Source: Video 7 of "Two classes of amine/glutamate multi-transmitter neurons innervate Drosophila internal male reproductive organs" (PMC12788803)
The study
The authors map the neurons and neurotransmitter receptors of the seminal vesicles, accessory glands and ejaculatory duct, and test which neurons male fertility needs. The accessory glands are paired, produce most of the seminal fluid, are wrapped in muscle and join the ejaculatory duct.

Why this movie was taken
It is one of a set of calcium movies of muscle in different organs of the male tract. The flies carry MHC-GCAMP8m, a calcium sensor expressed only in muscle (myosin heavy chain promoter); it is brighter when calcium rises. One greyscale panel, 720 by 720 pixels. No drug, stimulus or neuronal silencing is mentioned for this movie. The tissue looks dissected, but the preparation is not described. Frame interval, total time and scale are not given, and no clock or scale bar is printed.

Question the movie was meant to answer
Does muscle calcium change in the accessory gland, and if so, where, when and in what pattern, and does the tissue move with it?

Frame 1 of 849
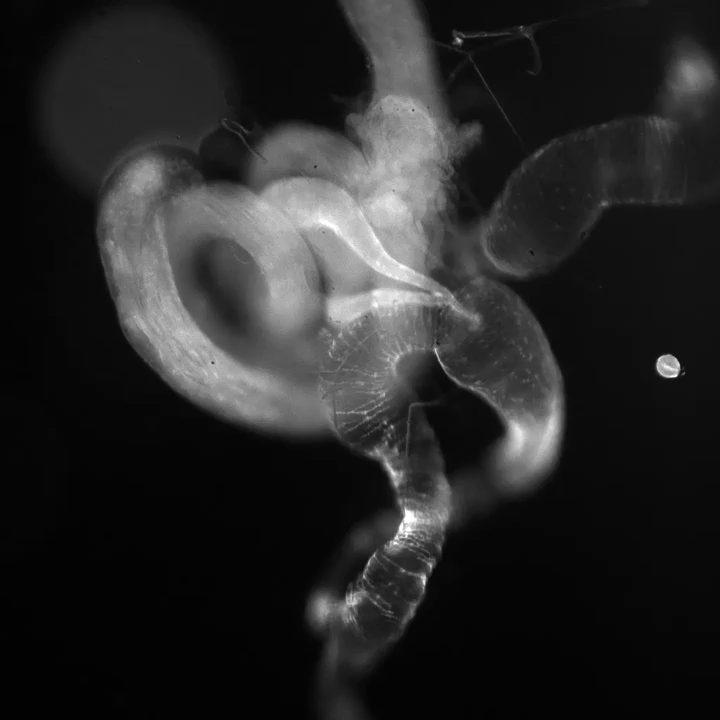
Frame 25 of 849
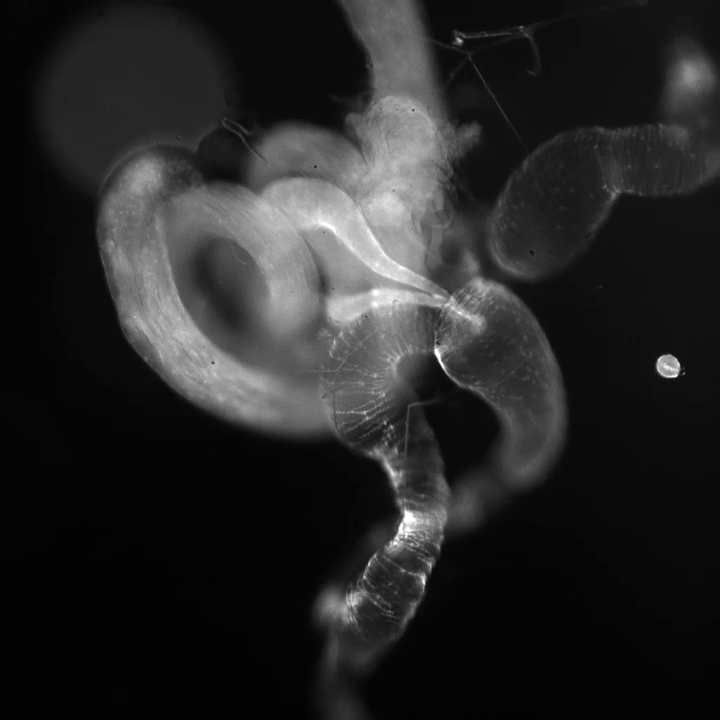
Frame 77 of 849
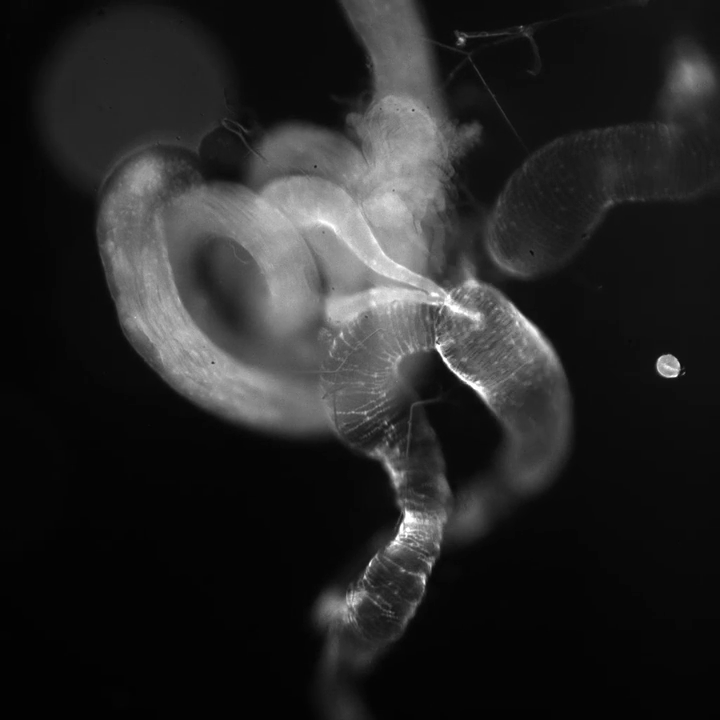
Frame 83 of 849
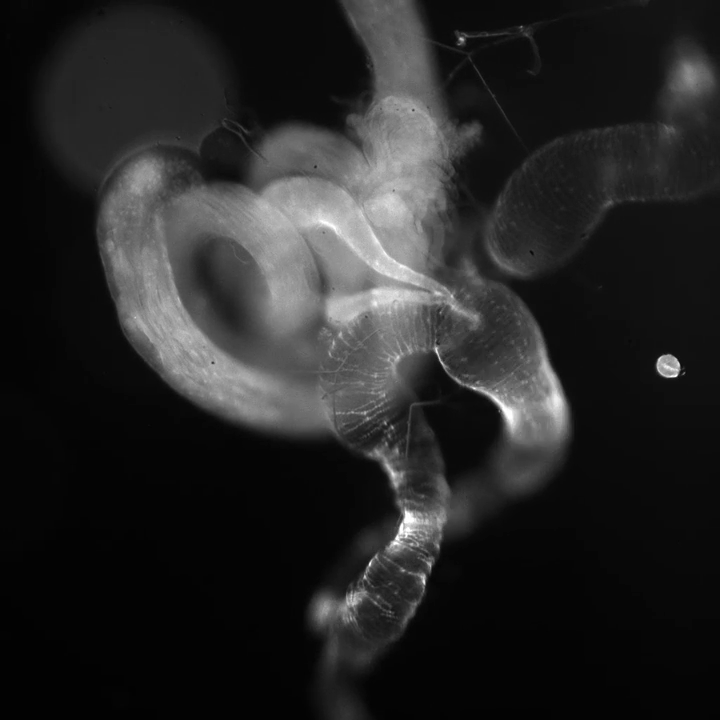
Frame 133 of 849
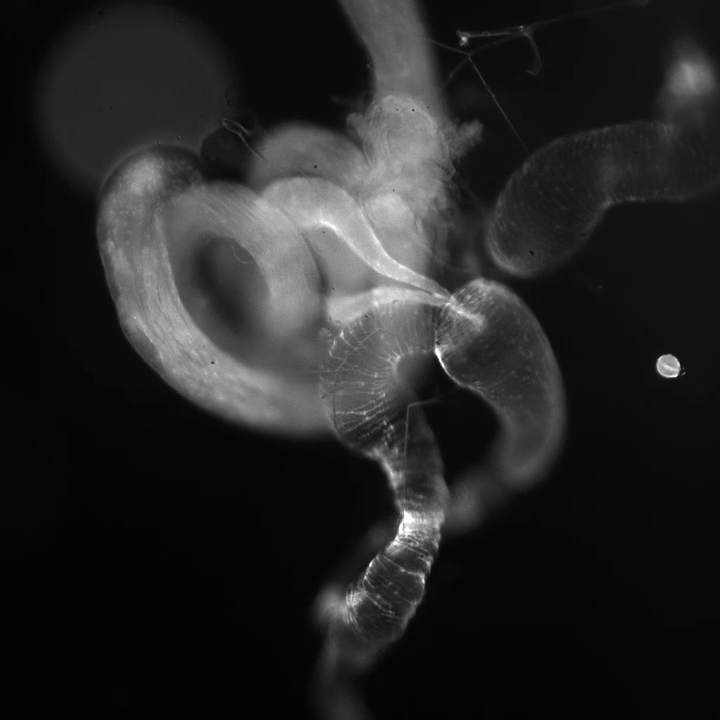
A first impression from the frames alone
Every gland-arm firing is followed by a wave in the probable ejaculatory duct. Seen: all six arm firings (near 5, 195-205, 319, 427, 595 and 779) are followed 21-38 frames later by a right-lobe wave, and a blurred tube behind the vesicle outlets lights with or shortly before that start (25, 235, 337-347, 461, 619, 805). The other eight lobe waves lack this prelude. The order holds whether or not the blunt segment also fires. Inference: a gland wave runs out of view to the gland base and excites the duct, so that loading with secretion would be followed by expulsion. The background only asks whether gland calcium changes, and does not mention a gland-to-duct relay. Lobe waves are only about 60 frames apart on average, so some chance overlap is expected, but the repeated blurred-tube step argues against pure coincidence.

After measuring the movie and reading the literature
Gland muscle waves may start duct waves
In one dissected fly male tract, all six strong gland contractions were followed by a glow in a blurred tube joining the ejaculatory duct. In five of six that glow came before the next duct wave, and the eight other duct waves lacked it; whether the gland causes the wave is untested.

A male fly must load seminal fluid from its accessory glands into the ejaculatory duct and expel it. Whether a gland contraction causes a duct wave cannot be tested here: nothing was cut, pinched or stimulated, and only one animal shows both events. What can be tested is order.

The arm of the blunt-ended tube, which looks like an accessory gland, fires six times; the right lobe, probably the ejaculatory duct, carries fourteen waves. In 6 of 6 cases a lobe wave follows the arm after 20 to 40 frames. The lag spread is tighter than chance (p below 0.01 in two shuffles), although lag range gives a weaker p of 0.039 in one.

The stronger evidence is a blurred tube that enters the lobe beside the vesicle outlets. In 5 of 6 gland-preceded waves it brightens by 12 to 24 grey levels before the vesicle tip; in the sixth it brightens in the same exposure. In 0 of 8 other waves does it brighten beforehand. The glow visibly runs towards the lobe in 2 of 6, and the lobe corner beside the tube leads the vesicle tip in 4 of 6. These leads are mostly within one exposure and may contain scattered light from the tube.

Several measurements go against a simple relay. The tube is out of focus and never seen to join the arm. In two firings the arm did not light from the tip side towards its base, yet lags were not shorter. The tube region also brightened near 209, 377, 443 and 727 without leading straight into a wave. Gland firing does not clearly shorten the interval to the next wave. A common drive, the other gland, or a step through the neighbouring sphincter therefore remains possible. No fluid movement was measured.

Other movies neither repeat nor refute this: 0 of 5 opened show strong gland firing with the duct base, while files 6 and 9 show duct waves without it. The gland is at most an additional starter.

The source paper assigns all duct waves to the vesicle sphincter, with some variation in the site. The files appear to match the captions in reverse order, so this may be the movie captioned for that variation. In the passages and figures opened, a gland-side start is not described, nor in passages from Rhodnius and silkworm papers. What is new is the gland-first sequence in one preparation; its cause is open.

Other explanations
1. Common drive: a hidden pacemaker, residual nerve release, or one gland exciting the other activates arm, tube and duct in sequence. For: variable arm direction, lags of 20-40 that do not follow direction. Against: orderly movement down the tube in two waves. About 0.25.
2. Tube is the other gland or another branch. For: continuity not seen; both glands meet at the duct (Figure 1). Against: nothing decisive. As the tube's identity about 0.3; overlaps with rival 1.
3. Chance overlap of two rhythms. For: lobe waves are about 60 frames apart; lag range p is only 0.039 by shift. Against: lag-spread p below 0.01 and the tube step. About 0.03.
4. Stray light or focus shift from gland contraction. For: tube brightenings at 209, 377 and 727 follow gland contractions. Against: steps of 12-13 levels in waves 347, 463 and 811 with the blunt end not firing. About 0.08.
5. Sphincter still starts the duct wave, with the tube wave only passing near or exciting it. For: the sphincter adjoins the corner and the leads are short. Against: vesicle tip lights after the corner in 4 of 6. About 0.12.
6. Backward spread from the duct. Against: tube leads in 5 of 6 and stays dark before eight others. About 0.02.

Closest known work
Nearest opened: PMC12788803 (source, passages read). Same: spontaneous duct waves with varying start site, and occasional strong gland contractions. Left as new: a gland firing followed by a step at a tube entering the duct in 6 of 14 waves, before the vesicle tip in 5.
PMC10146185 (Rhodnius, passages read): gland, vesicle and duct each contract spontaneously in vitro and are said to need coordination; recorded individually, no wave passing between them in the passages read.
PMC6381147 (silkworm, passages read): spontaneous peristaltic waves, strongest at the boundary of vesicle and duct; no gland-first order in the passages read.
PMC12324174 (preprint of the source): not opened.
Norville et al. 2010 (cited by the source): not opened; cited for duct waves that persist after nerves are cut.

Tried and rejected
Tested whether arm firings follow the previous lobe wave: irregular. Tested whether gland firings shorten the duct interval: no clear effect, which goes against pacing. Looked for a visible trail joining arm to tube: none clear, though a glow appears at the left of the blunt tip from about 16 frames after arm firing. Automatic onset failed for waves 623 and 647, and for the lower lobe edge in 713; its lower-edge comparison showed no group difference (p=0.49) and is not used. The same call's tube-rise comparison, spoiled by bad onsets (8.4 in wave 163, 0 in wave 623), was replaced by a fixed criterion. Looked for gland-duct pairing in files 6 and 9: no strong gland firing. Five searches found nothing closer.

